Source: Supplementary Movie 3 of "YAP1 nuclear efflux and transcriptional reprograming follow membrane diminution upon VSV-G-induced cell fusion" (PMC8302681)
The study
The authors make cultured cells express the viral fusogen VSV-G and wash them for 5-10 s with an isotonic low-pH buffer (Fusion Buffer) to induce adjacent cells to fuse, without tissue-specific signals. They then follow cell structure, metabolism and gene expression.

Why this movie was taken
It is part of the basic description of the system. Cells (most likely SUM-159, a human breast cancer line; not named in this legend) express VSV-G and mEmerald-GPI, a plasma membrane marker, shown in cyan to white. They were washed with Fusion Buffer before imaging. Lattice light-sheet volumes are shown as orthogonal (side-on) views. There are two panels, upper and lower, each with its own clock; whether they are different cell pairs or two sections of one pair is not stated. The companion movie's legend gives one volume every 30 s for 33 min, and the clocks here run 0.0 to 33.0 min. How long after the wash 0.0 min falls is not stated. Scale bar 10 µm.

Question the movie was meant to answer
What does the plasma membrane do after the wash, both where neighbouring cells meet and elsewhere, and when?

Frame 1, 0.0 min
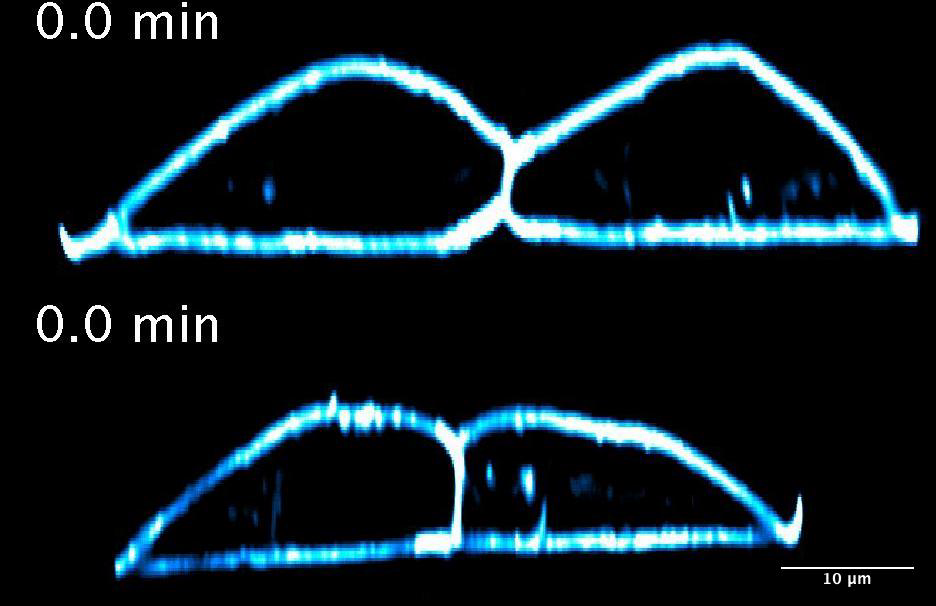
These are adherent cells, two per panel, displaying the viral fusogen VSV-G on their surfaces. From other work, brief acidification makes VSV-G refold, insert its hydrophobic fusion loops into the apposed membrane and pull the two bilayers together, first merging outer leaflets (hemifusion), then opening a pore. Cytoplasm can mix through a small pore, but making one cell body requires the pore to widen and the dividing membrane to be cleared. The movie asks when that happens and whether the free surface also responds.

mEmerald-GPI, anchored in the outer leaflet, outlines each cell: a flat basal membrane on the substrate, an arched dorsal membrane probably draped over the unlabelled nucleus, and thin margins. Sparse internal spots are probably endocytic compartments carrying the marker.

At this point the partners still look like separate compartments. A continuous membrane spans the contact from basal to dorsal surface, about 4-5 µm tall in the upper panel and 8 µm in the lower, with a dorsal cleft still marking the boundary. It should contain two bilayers too close to resolve. Hemifusion or tiny pores could already exist: both partners carry the marker, so lipid mixing would not show, and a side-on section samples only one plane of the contact.

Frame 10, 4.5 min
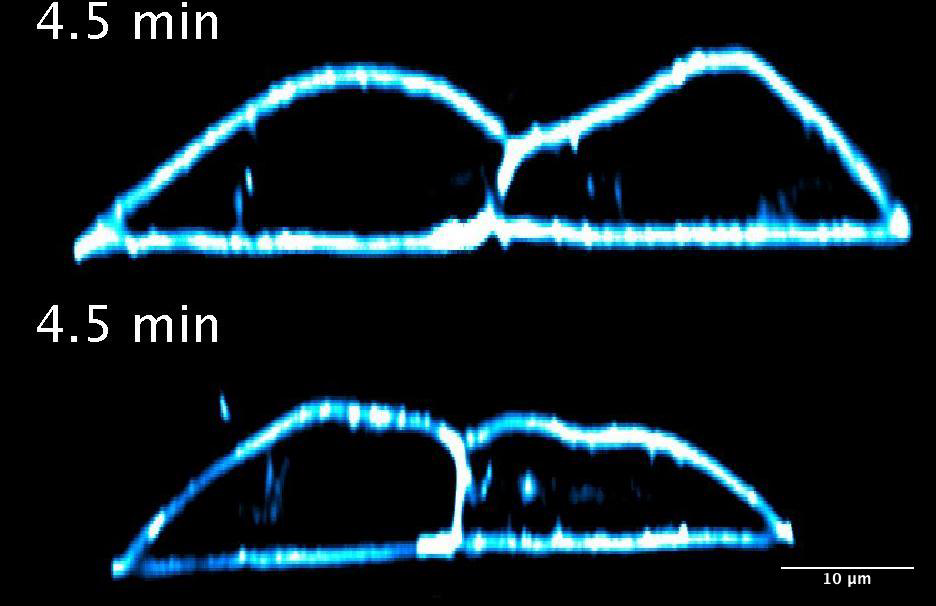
Fusion has not yet merged the cell bodies: a membrane still divides both pairs, so any pores formed by VSV-G remain too small to resolve or lie outside this section. The lower partition stays complete and only bows slightly. The upper one changes more. From about 2 min the raised basal notch beneath it flattens, and by 4.5 min the partition is thick dorsally but very thin just above the base. That could be an early opening, or just a tilted or faint stretch of membrane; a lasting gap would decide.

The free surface is also remodelling. Upturned margins, probably ruffles, subside over the first few minutes, and the upper pair's outer edges draw in by about 1 µm. The right-hand cells' dorsal membranes become gently concave. Cortical actin contraction or recovery from the wash could cause this, as could ordinary ruffling, so it is not yet evidence of fusion.

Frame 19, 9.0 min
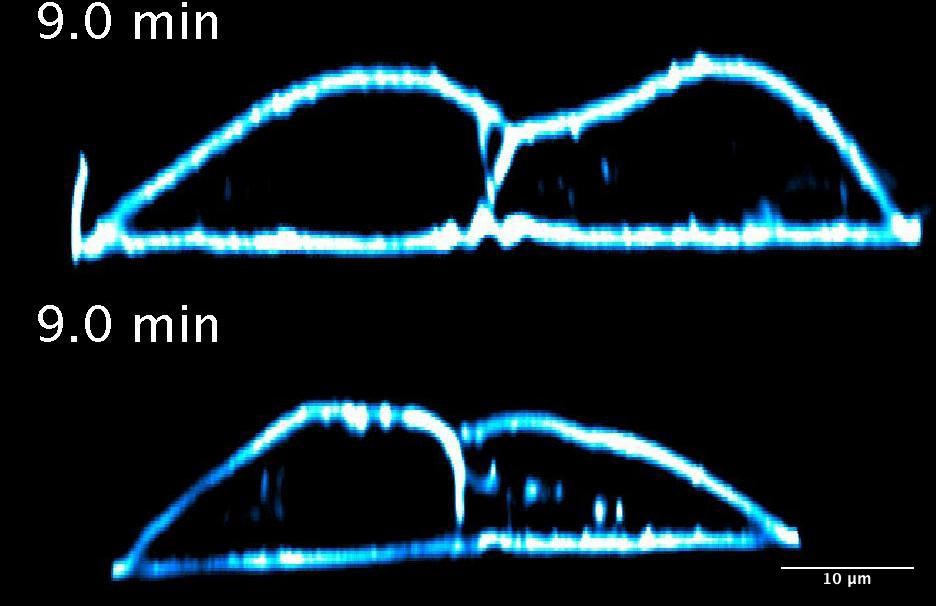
The contact is beginning to come apart near its base, but neither pair has become one cell body. In the upper pair, the dividing membrane splits from about 5 min into a thick right-hand wedge and a finer left-hand strand around a narrow space. Its link to the base then flickers: only a trace remains at 6-7 min, the left strand bridges at 7.5 min, a gap of about 1 µm opens at 8 min, and membrane rejoins the basal peak at 8.5-9 min. A pore margin moving through this plane could explain this, as could the partners' two membranes separating around trapped fluid; no gap lasts yet.

The lower partition loses its thick basal foot between 5.5 and 7.5 min, perhaps an overlapping lamella withdrawing, and by 9 min tapers to a faint line just above the base: a candidate opening. Marker-bearing spots persist beside it, so they could be endosomes or shed partition membrane.

The upper pair is also starting to change shape. The floor of its dorsal cleft rises by about 1 µm after 5 min, so the bodies begin to round together while membrane still spans this section; openings elsewhere along the contact may already permit it.

At the edges, the upper left margin throws up a ruffle about 8 µm tall from 7.5 min, and the right margins edge outward, which argues against sustained contraction.

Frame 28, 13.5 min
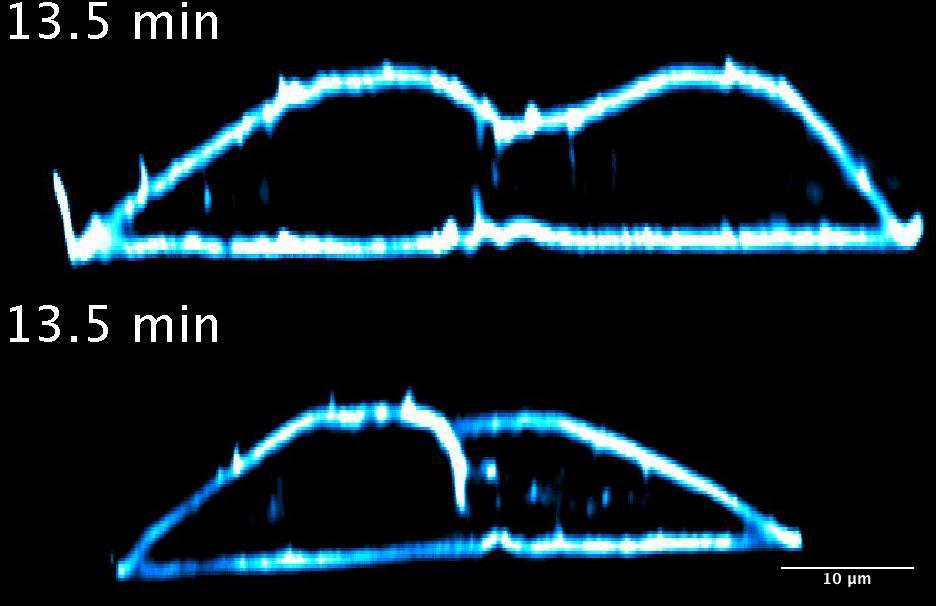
Both pairs have now probably opened into one another: gaps in the dividing membrane that earlier came and went now hold for several minutes in the upper pair and have just become lasting in the lower. The lower partition ends in a faint thread by 10 min; that thread still reaches the base at 11 min and again at 12.5 min, then stays apart, and by 13.5 min the free edge hangs just under 2 µm above the basal membrane. This fits an expanding fusion pore, with the two plasma membranes continuous around its rim. The upper partition comes away from its basal spike at about 9.5 min, although their tips lie almost side by side until 11 min. Both dorsal strands then shorten, and the right one thins and drops a detached-looking piece by 13.5 min, so retraction and fragmentation seem to act together. A section cannot show how far the openings extend sideways.

Rounding proceeds alongside opening but is far from complete: the upper dorsal cleft shallows from about 4.5 to 3.8 µm, and the lower one becomes a slight dip.

The upper left margin's tall ruffle folds back by 10 min, a flat lamella extends by 11 min, and this lifts into a new ruffle by 13 min, a cycle probably driven by actin. Small dorsal spikes also appear on both pairs, possibly actin protrusions or folds of excess membrane.

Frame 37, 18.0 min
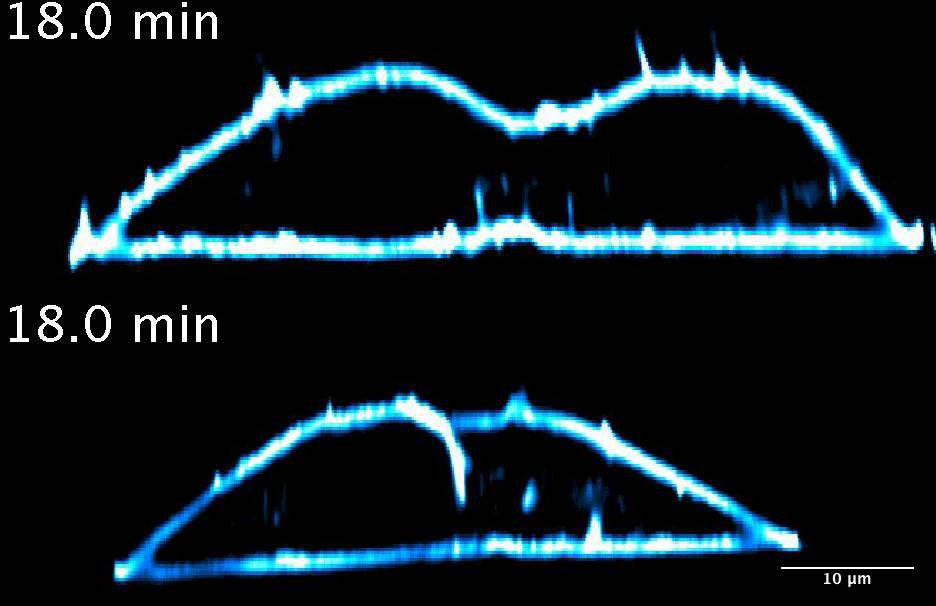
The upper pair now shares one cytoplasmic space in this section: the last dorsal strands of its dividing membrane shorten and fade through 15.5 min, and none hangs from the dorsal surface by 16 min. The basal part of the partition does not clear. A spike 2-3 µm tall still stands beside the raised base at 18 min, with fainter strands near it; it is probably partition remnant, since it has stayed in place since the partition parted from it. The two-humped outline persists, so clearing the partition does not by itself round the cells up; the cortex, adhesion or underlying nuclei probably hold the shape.

The lower pair opens more slowly. Its gap widens from about 1.7 to 2.4 µm as the edge itself rises, while a coherent flap still hangs from the dorsal surface. This looks like rim retraction of a sheet, whereas the upper pair's membrane reduced to strands and pieces.

Away from the contact, the upper left ruffle shortens, and spikes up to about 3 µm rise from the right dorsal surface by 17-18 min. A thin protrusion on the lower left cell appears only intermittently, probably waving through the section. Absorbed partition membrane could feed such protrusions, but ordinary actin activity would look similar.

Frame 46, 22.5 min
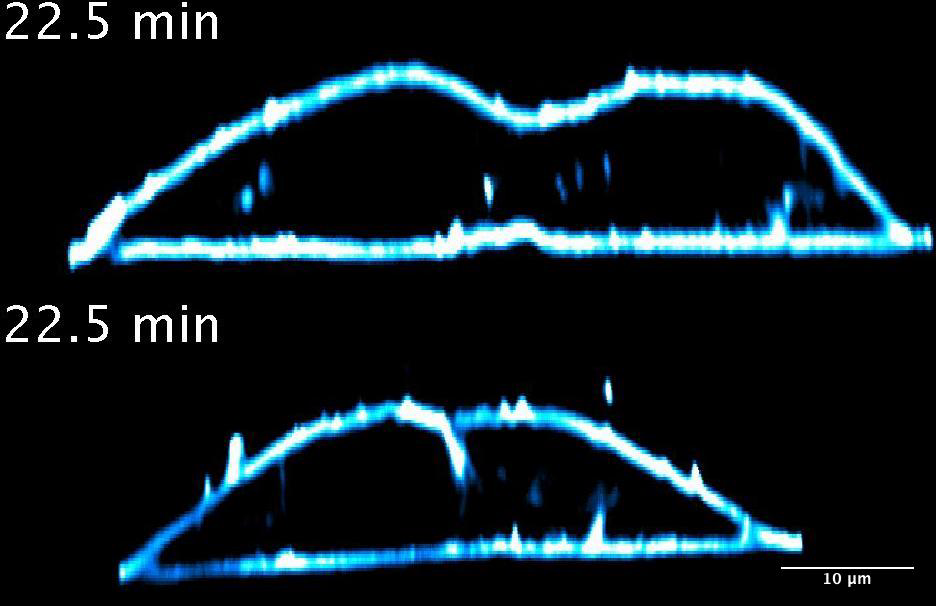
The lower pair's opening keeps widening because the dividing membrane itself is now withdrawing. Its free edge rises about 1.5 µm, mostly after 19.5 min, while the base stays put, leaving a gap near 4 µm. The flap stays coherent and attached dorsally as it shortens, which supports rim retraction. Its membrane is probably flowing into the dorsal surface, although flap tilting out of the section could contribute.

The upper pair remains open but relaxes only slightly: its dorsal cleft shallows by about 0.4 µm, less than while the partition was opening, so clearing the partition has not sped up the change of shape. The basal spike at the old contact stays attached through 22 min, then appears as an isolated spot at 22.5 min. A partition remnant or membrane tubule may be pinching off, but it could have tilted out of plane.

Elsewhere, the upper right dorsal spikes subside by 19.5 min and the left marginal ruffle folds back by 22 min. The lower left cell briefly raises a bent protrusion about 6-7 µm tall at 20 min. Such rapid turnover suggests ordinary actin activity.

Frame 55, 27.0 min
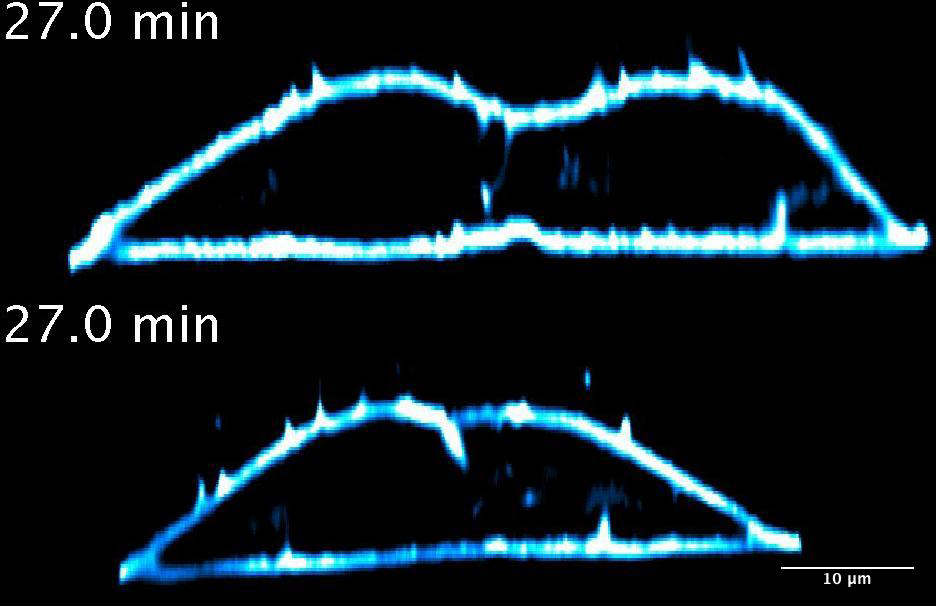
Clearance in the lower pair slows toward the end of this interval, and in the upper pair it proves incomplete. The lower flap first keeps withdrawing: its edge rises a further 1.3-1.5 µm by 25.5 min, leaving a gap of about 5.5 µm, and then holds. Falling membrane tension or attachment to junctional cortex could slow its rim. Faint fragments appear just below its edge around 25-26 min, either shed partition membrane or passing endosomes.

In the upper pair, a fine strand joins the dorsal cleft to the spot above the raised base from 25.5 min, is strongest at 26 min and is thin but still present at 27 min. The spot itself shows a thin basal tether through most of the interval, so pinching off looks unlikely. The strand is probably a surviving partition thread or pore margin drifting into this section, so the membrane may not have cleared across the whole contact. The cleft shallows only slightly, by about 0.3 µm.

On the free surface, an upper right dorsal spike reaches about 4 µm by 26 min and then shortens, while the lower left protrusion comes and goes, consistent with continuing actin-driven turnover.

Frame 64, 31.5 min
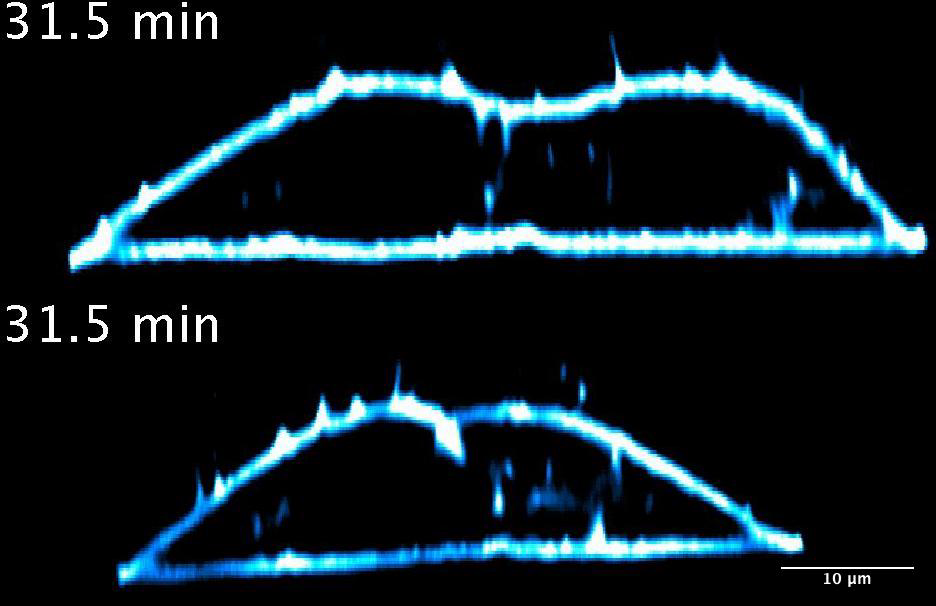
The fused pairs stay open and are settling slowly while the last dividing membrane persists. In the upper pair, the strand crossing the contact flickers rather than simply fading: it is lost at 29 min, returns at 29.5-30 min, and is only a trace by 31.5 min. Two stubs about 2-3 µm long remain beneath the dorsal cleft, with a spot still above the base. Such comings and goings suggest a thread or hole margin drifting through the section, though it may be thinning as well. The cleft keeps shallowing slowly, by about 0.5 µm, while the outer margins hold, probably anchored by adhesion.

In the lower pair, the flap thickens and blunts. Its edge holds until about 29 min and then creeps up by roughly 0.5 µm, so clearance is slow but not finished. Compaction or folding of residual membrane could explain the thickening. Brighter spots below and beside it from about 30 min, within the right-hand cell, could be shed partition or endosomes.

Elsewhere, an upper left dorsal spike reaches about 5 µm by 28.5 min, then leans over and collapses by 30 min. On the lower right dorsal surface, an outward spike disappears by 28.5 min and a short inward projection forms nearby by 30 min, perhaps an endocytic tubule or fold retrieving membrane.

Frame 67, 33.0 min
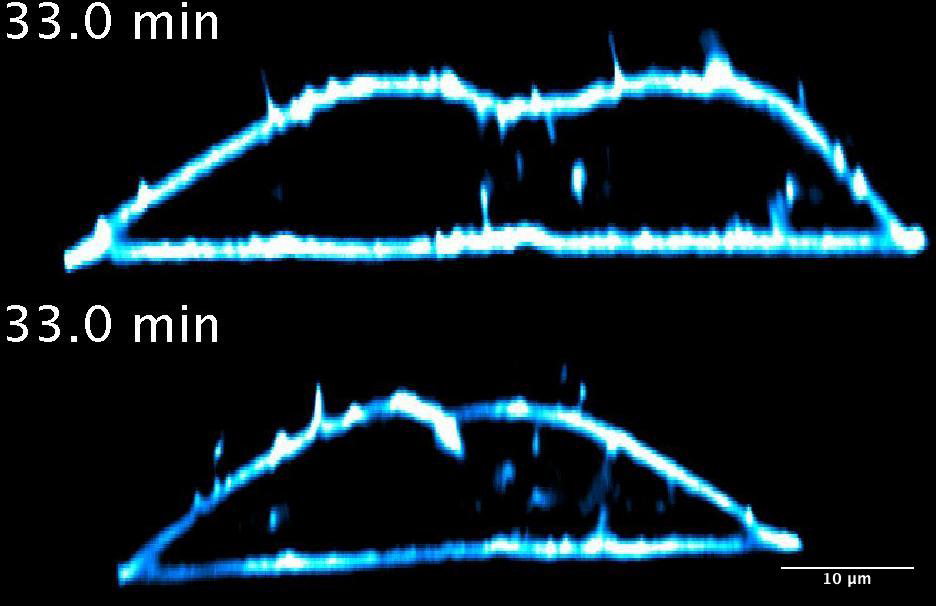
Both fused pairs end the movie open but only partly remodelled. The lower flap, now a thick blunt stub, is still withdrawing slowly: its edge rises about another 0.3 µm, leaving a gap of roughly 6 µm, at about 0.2 µm per minute since 29 min, half the pace it had around 20-25 min. Cortex could be resisting its rim, or membrane tension could be low. In the upper pair, the strand across the contact is absent, while its lower end stays tethered to the base and the dorsal stubs shorten slightly. This favours a broken thread with residual stumps, though drift out of section remains possible. The cleft hardly shallows further.

Membrane traffic or folding continues inside. A spot appears in the upper right cell by 32.5 min, probably an endosome. In the lower right cell, a faint strand links the inward dorsal projection with a long-standing basal spike at 32 and 33 min, perhaps a tubule or infolded sheet, well away from the contact.

Dorsal spikes still turn over: one near the lower flap leans and disappears, while new or longer ones rise on the upper pair. They keep renewing although little partition membrane is now being released in these sections, so ordinary actin activity is probably enough to sustain them.

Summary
VSV-G on neighbouring adherent cells is thought to merge their apposed membranes after brief acidification. The resulting pores must then widen before the dividing membrane is cleared. mEmerald-GPI shows only this later, visible stage.

At 0.0 min a membrane separated both pairs. The upper partition thinned basally by 4.5 min, split into two strands, and lost and regained contact with the base until 9.0 min. It parted lastingly from about 9.5 min; its dorsal strands shortened and broke, and none hung dorsally by 16 min, while a basal spike stayed. A thin strand crossed the contact from 25.5 min and flickered until about 31.5 min. The lower partition tapered to a thread by 10 min and stayed apart from the base from 13 min. Its coherent flap retracted until 25.5 min, paused, then crept up slowly, ending about 6 µm above the base.

Shape changed alongside. The upper dorsal cleft shallowed from about 6 to just over 2 µm, mainly because its floor rose by 3 µm. This began at about 5-6 min, was fastest until 12 min and continued slowly, so it did not wait for the partition to clear. The footprint barely changed, probably because adhesion held it. Ruffles and dorsal spikes turned over throughout, and spikes became more numerous. Upper-pair sizes assume that the single scale bar applies to both panels.

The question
The movie answers partly. Where cells meet, the dividing membrane first opens near its base, with lasting gaps from about 9.5 min in the upper pair and 13 min in the lower. It is then cleared incompletely by 33.0 min: the upper partition reduces to strands, pieces and a basal remnant, and the lower withdraws as a sheet. The frames at 0.0, 9.0, 18.0 and 27.0 min show this best. Elsewhere, the free membrane ruffles and grows spikes while the overall outline becomes shallower (compare 0.0 and 33.0 min).

First fusion cannot be timed: both partners carry the marker, small pores are unresolved, and the delay after the wash is unknown. It probably came earlier. In other work, cytoplasmic dye crossed between VSV-G cells within a minute of acid treatment [PMC6045571], and in this study's cytoplasmic-mixing movie some unlabelled cells fill within 1-3 min of its clock. Single sections may miss earlier openings, and without unfused controls, surface activity cannot be attributed to fusion.

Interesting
1. The dividing membrane clears in two ways: the upper leaves threads and pieces, although its strands also retract, and the lower withdraws as a sheet. Multiple pores versus one dominant pore could explain this. The companion face-on movie shows both in one cluster, a partition developing holes bounded by threads and another persisting as a broad sheet. I am fairly sure of the difference, less of its cause. Segmenting full volumes and varying VSV-G density would test it.

2. The lower flap slows to a thick stub about 3 µm long. Its edge rises about 0.4 µm per minute between 19.5 and 25.5 min, hardly at all until 29 min, then about 0.2 µm per minute. Junctional cortex could hold it, or falling tension could weaken the driving force; folding could explain its thickness. The slowing is fairly certain in this section, its cause speculative. Imaging actin and cadherin, cutting the cortex by laser and measuring tension would separate these.

3. Dorsal spikes multiply, from almost none in these sections before 6 min to about four to eight per section late in the movie, and marker-rich spots and ridges roughly double their share of the surface in the companion face-on view. Partition membrane may be stored there, and another fused pair in this study ends with about a fifth less surface area than at its early peak, so surplus membrane may later be removed; but recovery from the wash could also raise spikes. I am confident of the increase, not of its cause. Counting spikes in washed cells without VSV-G, unfused washed neighbours and actin-inhibited pairs, and photoconverting a membrane marker in the partition, would test this.

